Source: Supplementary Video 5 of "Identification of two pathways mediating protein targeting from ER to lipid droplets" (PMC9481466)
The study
The authors use cultured Drosophila S2R+ cells to study how proteins move from the endoplasmic reticulum (ER) to lipid droplets (LDs), and which proteins this needs.

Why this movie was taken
It is a second example of a photobleaching (FRAP) experiment. Cells carry GFP-seipin at its own genomic locus (seipin belongs to the complex where LDs form in the ER) and transiently express Halo-GPAT4, a lipid-synthesis enzyme found in the ER and on LDs. They were kept in oleate medium for 6-10 h to induce LDs; then Halo-GPAT4 on an LD was bleached. Top row: whole cell (scale bar 5 µm); bottom row: the boxed area enlarged (1 µm). Left: Halo-GPAT4 in white. Centre: GFP-seipin in white, LDs in blue. Right: merge, GPAT4 green, seipin magenta, LDs blue (green over blue looks cyan). Spinning disk confocal. Clock in min:s, from -01:00 to 10:00, 23 frames, so about 30 s apart; bleaching at 00:00 (stated for the companion video).

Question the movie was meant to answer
After bleaching, does GPAT4 signal return to the LD, and if so, where does it enter relative to the seipin spots?

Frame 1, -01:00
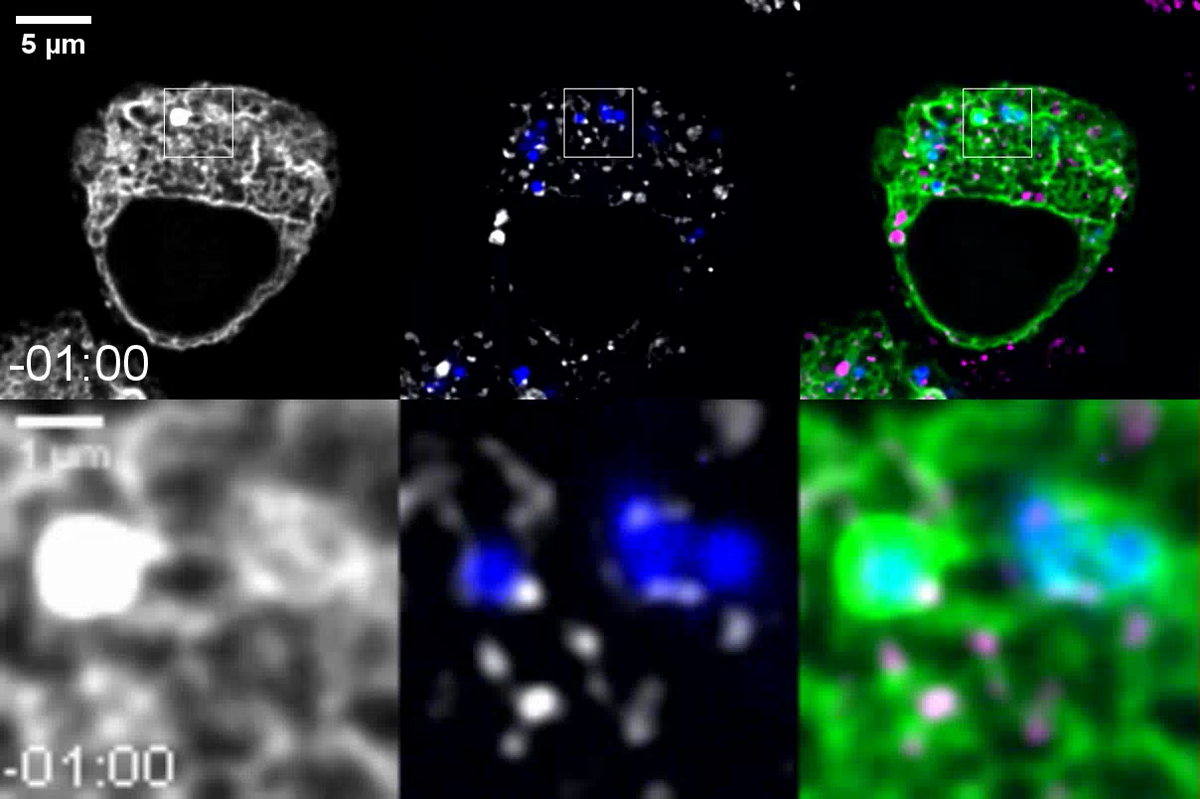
This S2R+ cell, fed oleate for hours, is storing fatty acids as triacylglycerol in lipid droplets, each an oil core under a phospholipid monolayer. GPAT4 catalyses the first step of glycerolipid synthesis. From other work, it sits in the ER bilayer through a hydrophobic hairpin, and can move onto the droplet monolayer where the two membranes are continuous. Seipin forms ring-shaped oligomers in the ER that organise droplet assembly and hold the ER-droplet neck, so it is one possible gateway; a separate membrane bridge is another.

Before bleaching, Halo-GPAT4 fills the reticular ER and outlines the unlabelled nucleus as nuclear envelope, but it is far more concentrated on one droplet in the boxed region. That droplet has a bright GFP-seipin focus against one side, while GPAT4 also extends in a short point from another part of its edge, perhaps toward adjoining ER. The neighbouring droplet cluster carries seipin foci too, yet its GPAT4 is much weaker, so seipin nearby does not by itself predict GPAT4 loading.

Steady accumulation cannot reveal whether GPAT4 is still arriving. Bleaching the loaded droplet makes the existing pool dark, so any returning signal should report newly delivered protein, and its first position the likely entry site.

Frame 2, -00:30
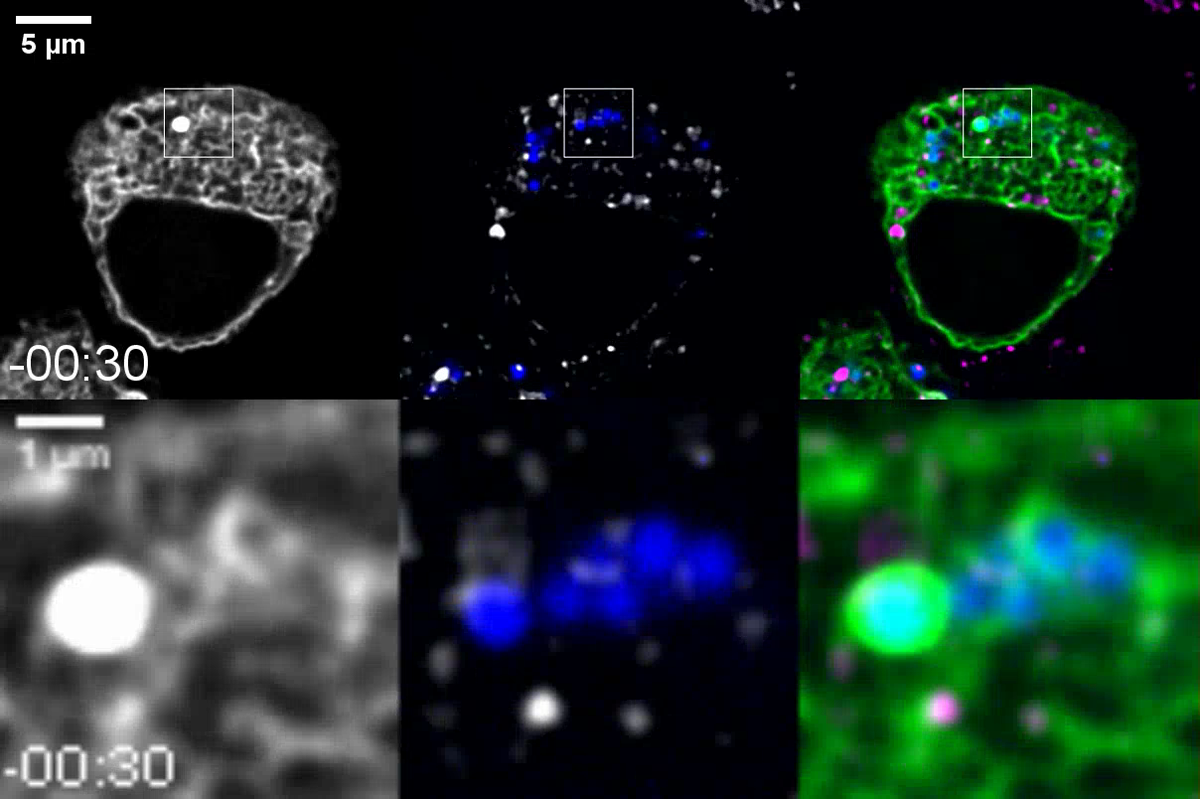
The loaded droplet keeps its GPAT4 while its surroundings rearrange. Its monolayer stays far brighter than the ER, but the droplet has shifted roughly half a micrometre and the neighbouring cluster now reaches its edge, with several smaller droplets distinguishable. Such movement within 30 s is ordinary for organelles embedded in a moving ER network, probably helped by cytoskeletal forces.

The seipin focus that sat against this droplet is no longer visible there. Only a faint, diffuse seipin patch lies on another side, while the bright focus about a micrometre away was probably already present. Either the droplet turned and carried its neck out of the focal plane, or that focus was simply in nearby ER; one optical section cannot separate these. The GPAT4 point has also gone, leaving a rounder outline, so it was a transient contact or passing ER at most and is weak evidence for an entry bridge. Bleaching has not yet occurred, so GPAT4 delivery remains untested.

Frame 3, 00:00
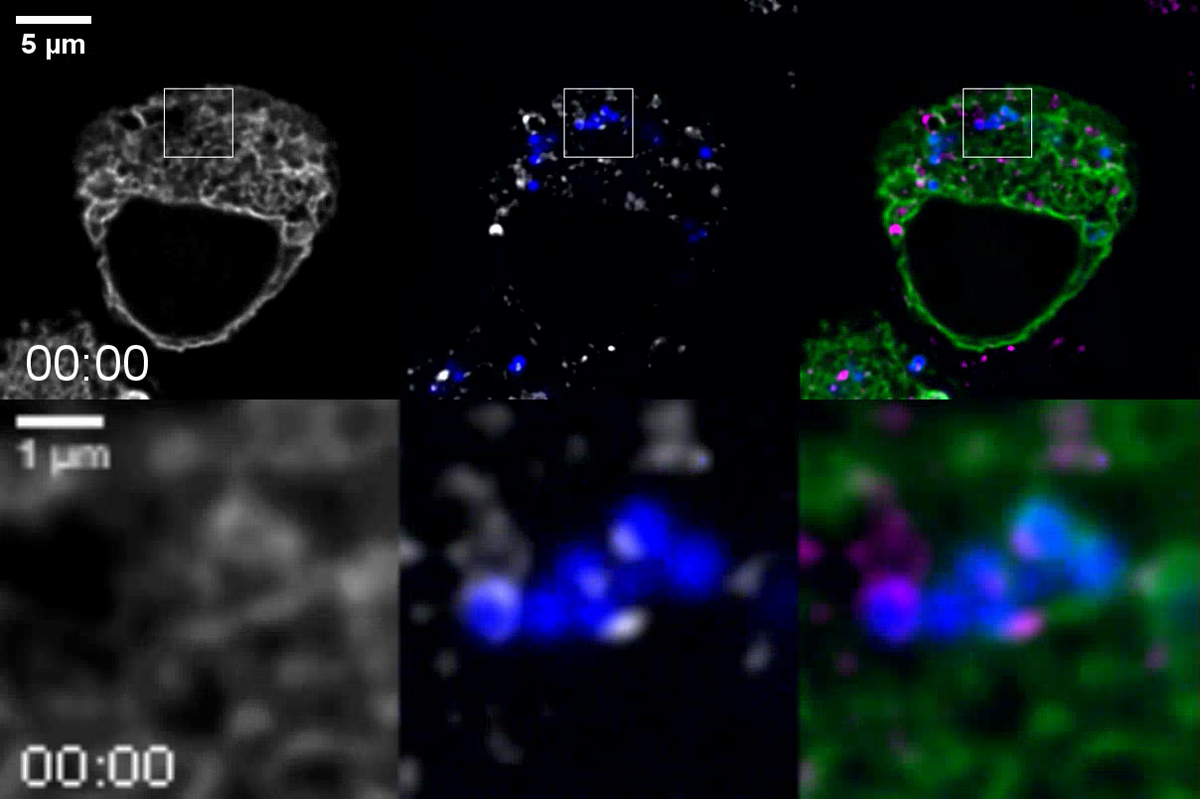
The bleach has destroyed the fluorescence of the loaded droplet's GPAT4 but left the droplet itself in place. Its oil core still sits at the end of the cluster at almost the same size and position, so the vanished Halo signal means darkened enzyme, not a lost or moved droplet. That dark GPAT4 is probably still on the monolayer, and only newly arriving, unbleached enzyme can brighten it.

The surrounding ER has dimmed too, to about half in the boxed region and most deeply beside the droplet, while the nuclear envelope stays bright. The ER is continuous and GPAT4 diffuses within it, so unbleached enzyme can refill this region first; early recovery will therefore reflect both ER refilling and transfer to the droplet.

GFP-channel signal now forms a crescent on the droplet's edge, next to the diffuse seipin patch, and a bright seipin focus touches the cluster farther along. The crescent may not be seipin. In the companion photobleaching video a similar halo appears around the bleached droplet at the moment of bleaching and fades over about three minutes. Bleached organic dyes can turn into blue-shifted fluorescent products (PMC11543600), so part of this crescent could be altered Halo dye, though seipin-bearing ER pressed against the droplet would look alike. It does not mark an entry site.

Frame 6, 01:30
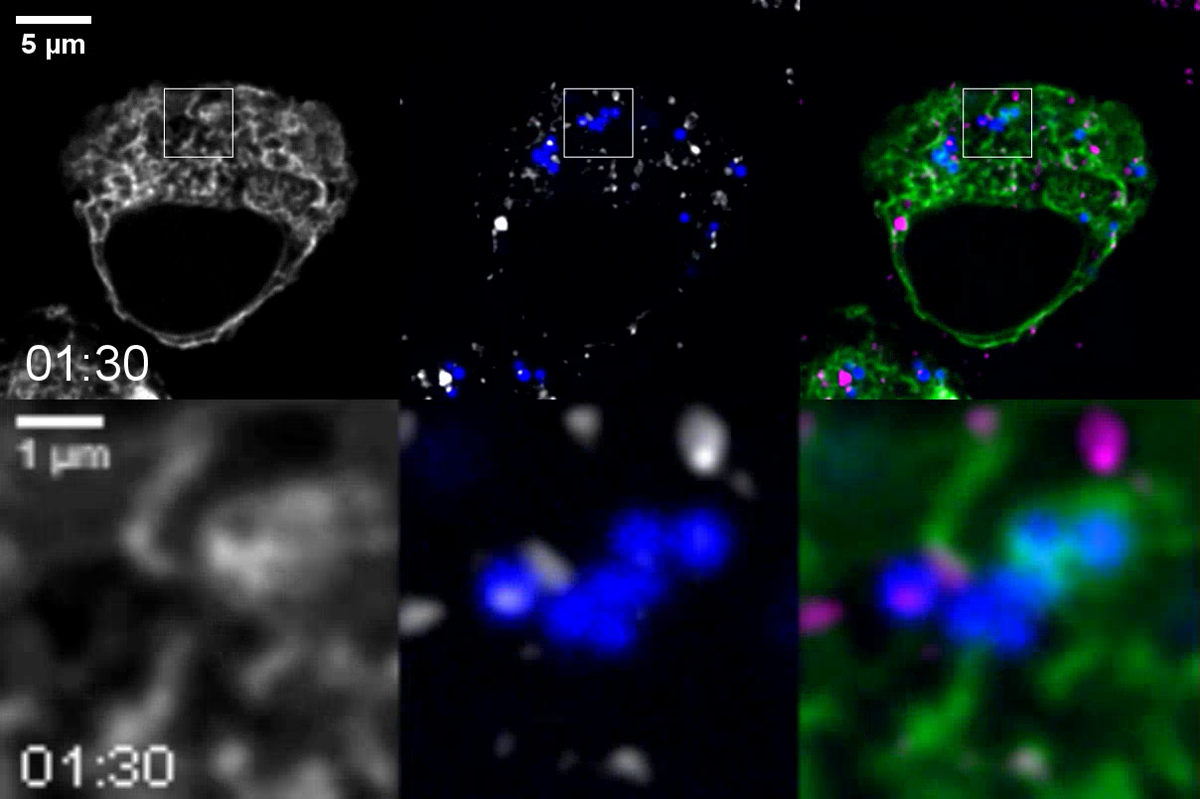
The ER near the bleached droplet has partly regained GPAT4, while the droplet has not. Unbleached enzyme diffusing through the continuous ER has probably moved into the tubules, which now stand out near the droplet, one curving almost to its edge. The refilling is incomplete: ER here, and across the cell, is still clearly dimmer than before bleaching, so the bleach removed part of the cell's usable pool. The droplet, still at the end of the cluster, is among the darkest places in this network with no visible GPAT4 rim, and at 00:30-01:00 it bordered a GPAT4-poor gap over a micrometre wide. ER supply alone does not explain the lag; few ER contacts, or slow transfer onto the monolayer, probably do.

GFP-channel signal has stayed at this droplet throughout: the crescent gave way to compact foci that shifted along its edge, and one now lies between it and the cluster while another overlaps it. The compact spots are probably seipin, although bleached dye may add to the signal over the droplet. Seipin proximity therefore has not produced detectable GPAT4 entry within 90 s, although one optical section cannot prove a working neck.

At the cluster's far end, GPAT4 has brightened again around droplets that already carried some before the bleach, either on their surfaces or in ER wrapped around them. This does not count as recovery of the bleached droplet.

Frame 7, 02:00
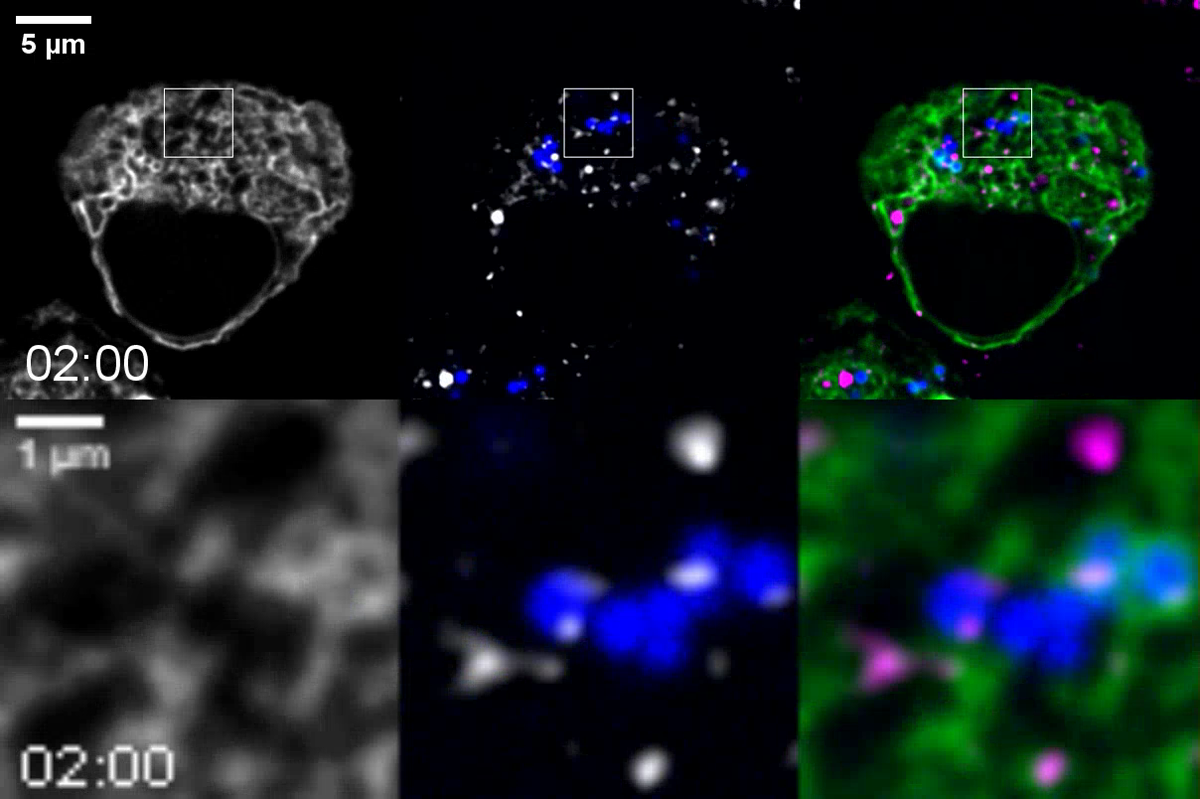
The bleached droplet still has no detectable GPAT4 rim two minutes on, though the surrounding ER keeps supplying enzyme. The tubule that curved toward the droplet has been replaced by a denser mesh as the ER remodels, and ER strands pass close to it, yet its surface stays dark. This strengthens the view that transfer, not ER refilling, is limiting.

Two seipin foci now sit on this droplet, one along the side facing the cluster and one farther round its edge, with a branched seipin patch in the ER nearby. So even two foci at its edge do not bring visible GPAT4, at least on this timescale.

At the cluster's far end, GPAT4 now resolves into a rim around a dark centre at the outermost droplet, which could be loaded monolayer or closely wrapped ER. Seipin foci are present there again. Seipin also touched this end at 00:00-01:00 and was out of view at 01:30, and GPAT4 was there before the bleach, so neither order of arrival nor an entry site can be read from these foci.

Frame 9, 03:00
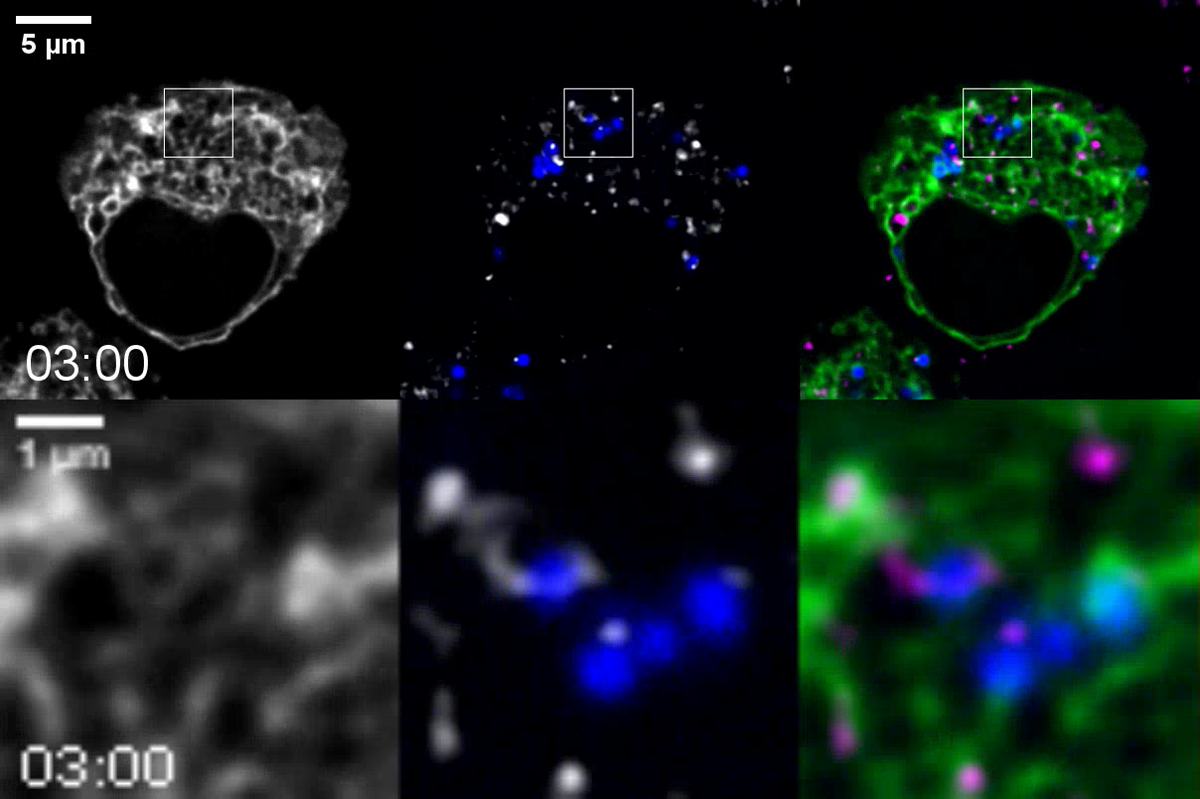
The cluster is loosening while GPAT4 stays absent from the bleached droplet. At three minutes that droplet, now separated from its neighbours by a clear gap, still has no GPAT4 rim. It is therefore not simply tracking the supply in nearby ER, which again supports slow or absent transfer.

Seipin at its edge has gone from a single patch to an elongated strand that reaches away toward a bright focus in GPAT4-rich ER. This may be seipin-bearing ER drawn out along the droplet, or foci smeared as they moved during exposure. GPAT4 does not follow the strand onto the droplet, so it is not evidence of an entry route.

The droplet now ending the far side of the cluster carries strong GPAT4 over part of its surface. It is probably the former inner neighbour, since the GPAT4-bright outermost droplet moved to the edge of the enlarged area and is no longer seen. The nuclear envelope has also indented, so cell movement or a focus shift may contribute to these changes.

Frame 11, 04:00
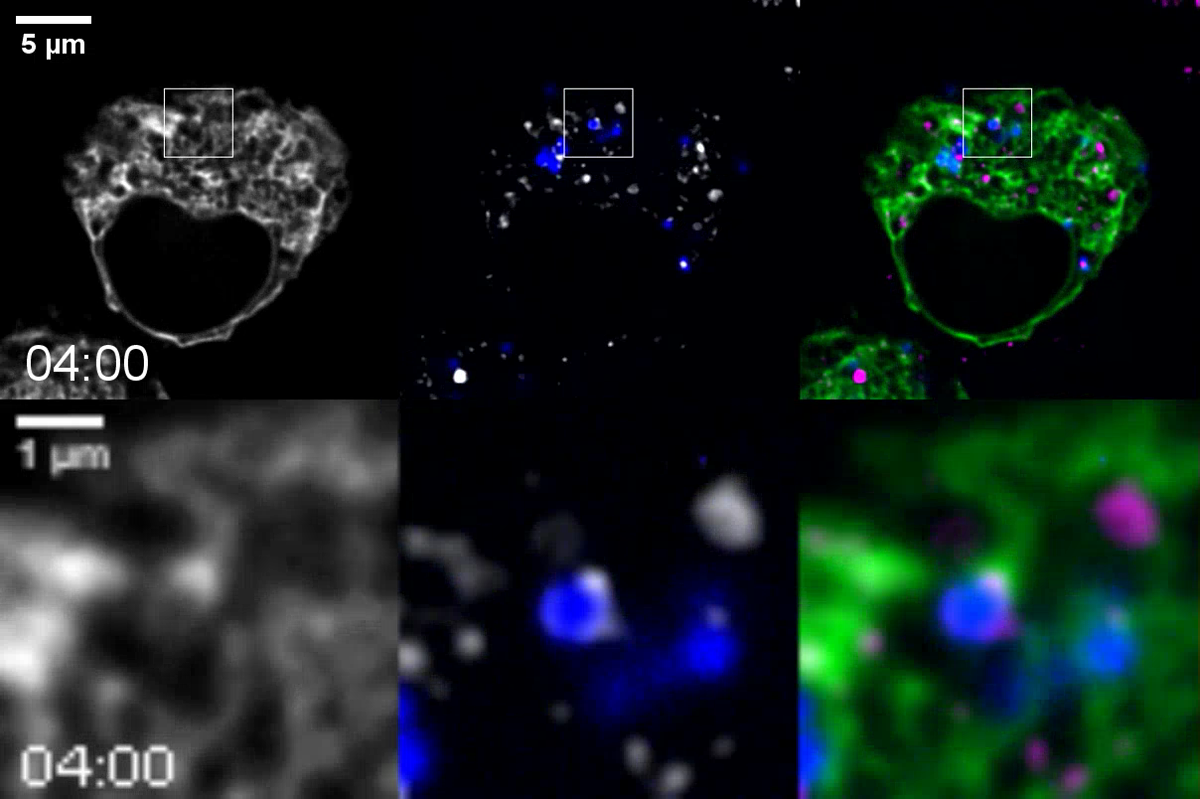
GPAT4 has now gathered at one point on the bleached droplet's edge, and this point coincides with seipin. A weak GPAT4 patch appeared there by 03:30 and is brighter at 04:00, overlapping a GFP-seipin focus and joined to ER that runs away from the droplet. The rest of the surface is less dark than before but no brighter than the average ER mesh around it, so it shows no rim.

This is the first candidate entry site: unbleached enzyme could be crossing onto the monolayer at a seipin-marked neck. However, a lasting local excess is not expected on a fluid monolayer. At GPAT4's measured mobility (about 0.08 µm²/s on droplets in human cells, PMC13278972; 0.035 µm²/s in Drosophila ER, PMC3913038) it would round a droplet this size in roughly 5-20 s, although confinement on the surface could slow it. The patch is therefore more likely GPAT4 in ER docked at the seipin site, with little or no transfer yet.

The seipin strand has left this droplet, and a very bright focus between it and its neighbour at 03:30 has vanished, so these contacts are short-lived or moved out of focus. GPAT4 at the far-end droplet has also dimmed as its inner neighbours blurred, which favours wrapped ER or a focus change there over stable surface loading.

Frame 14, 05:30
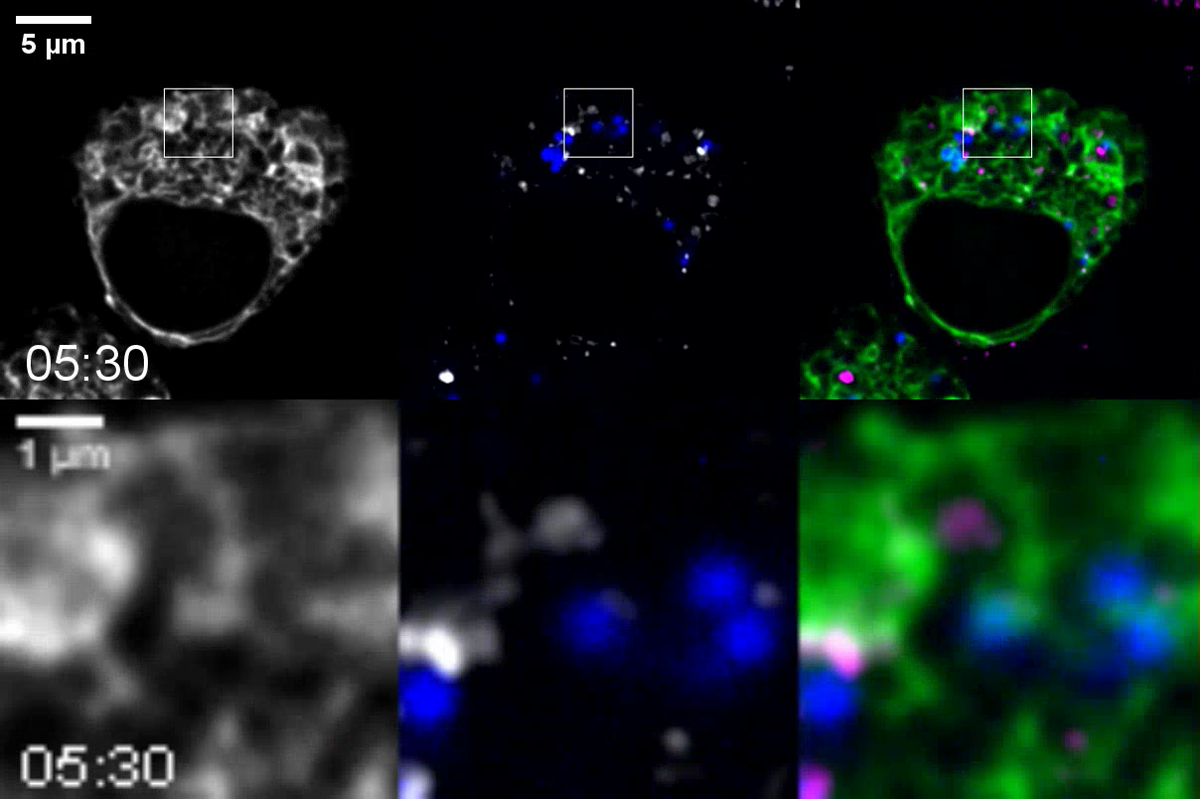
GPAT4 may be starting to return to the bleached droplet, but the gain is not yet secure. By 04:30 the signal covered about half of the droplet and exceeded most of the surrounding ER. By 05:00-05:30 it had slipped back to the level of average ER, while the oil core faded at 05:30, probably by drifting partly out of focus. ER above or below the droplet could therefore supply much of this signal, and no clear rim has formed.

The place of arrival is ambiguous too. The ER strand that ends on the seipin-marked edge is still there at 05:00, and GPAT4 remains strongest on that side, which fits slow delivery through a seipin-associated neck. Yet at 04:30 a brighter, seipin-free mass of GPAT4-rich ER also reached the droplet from another side, so the two contacts cannot be told apart as sources.

Seipin at this edge stayed bright to 04:30, then faded to a thin trace. Its neck may have turned out of focus. The much brighter seipin beside GPAT4-rich ER at 05:30 adjoins another droplet, whose core shows little GPAT4, so seipin contact alone still does not ensure loading.

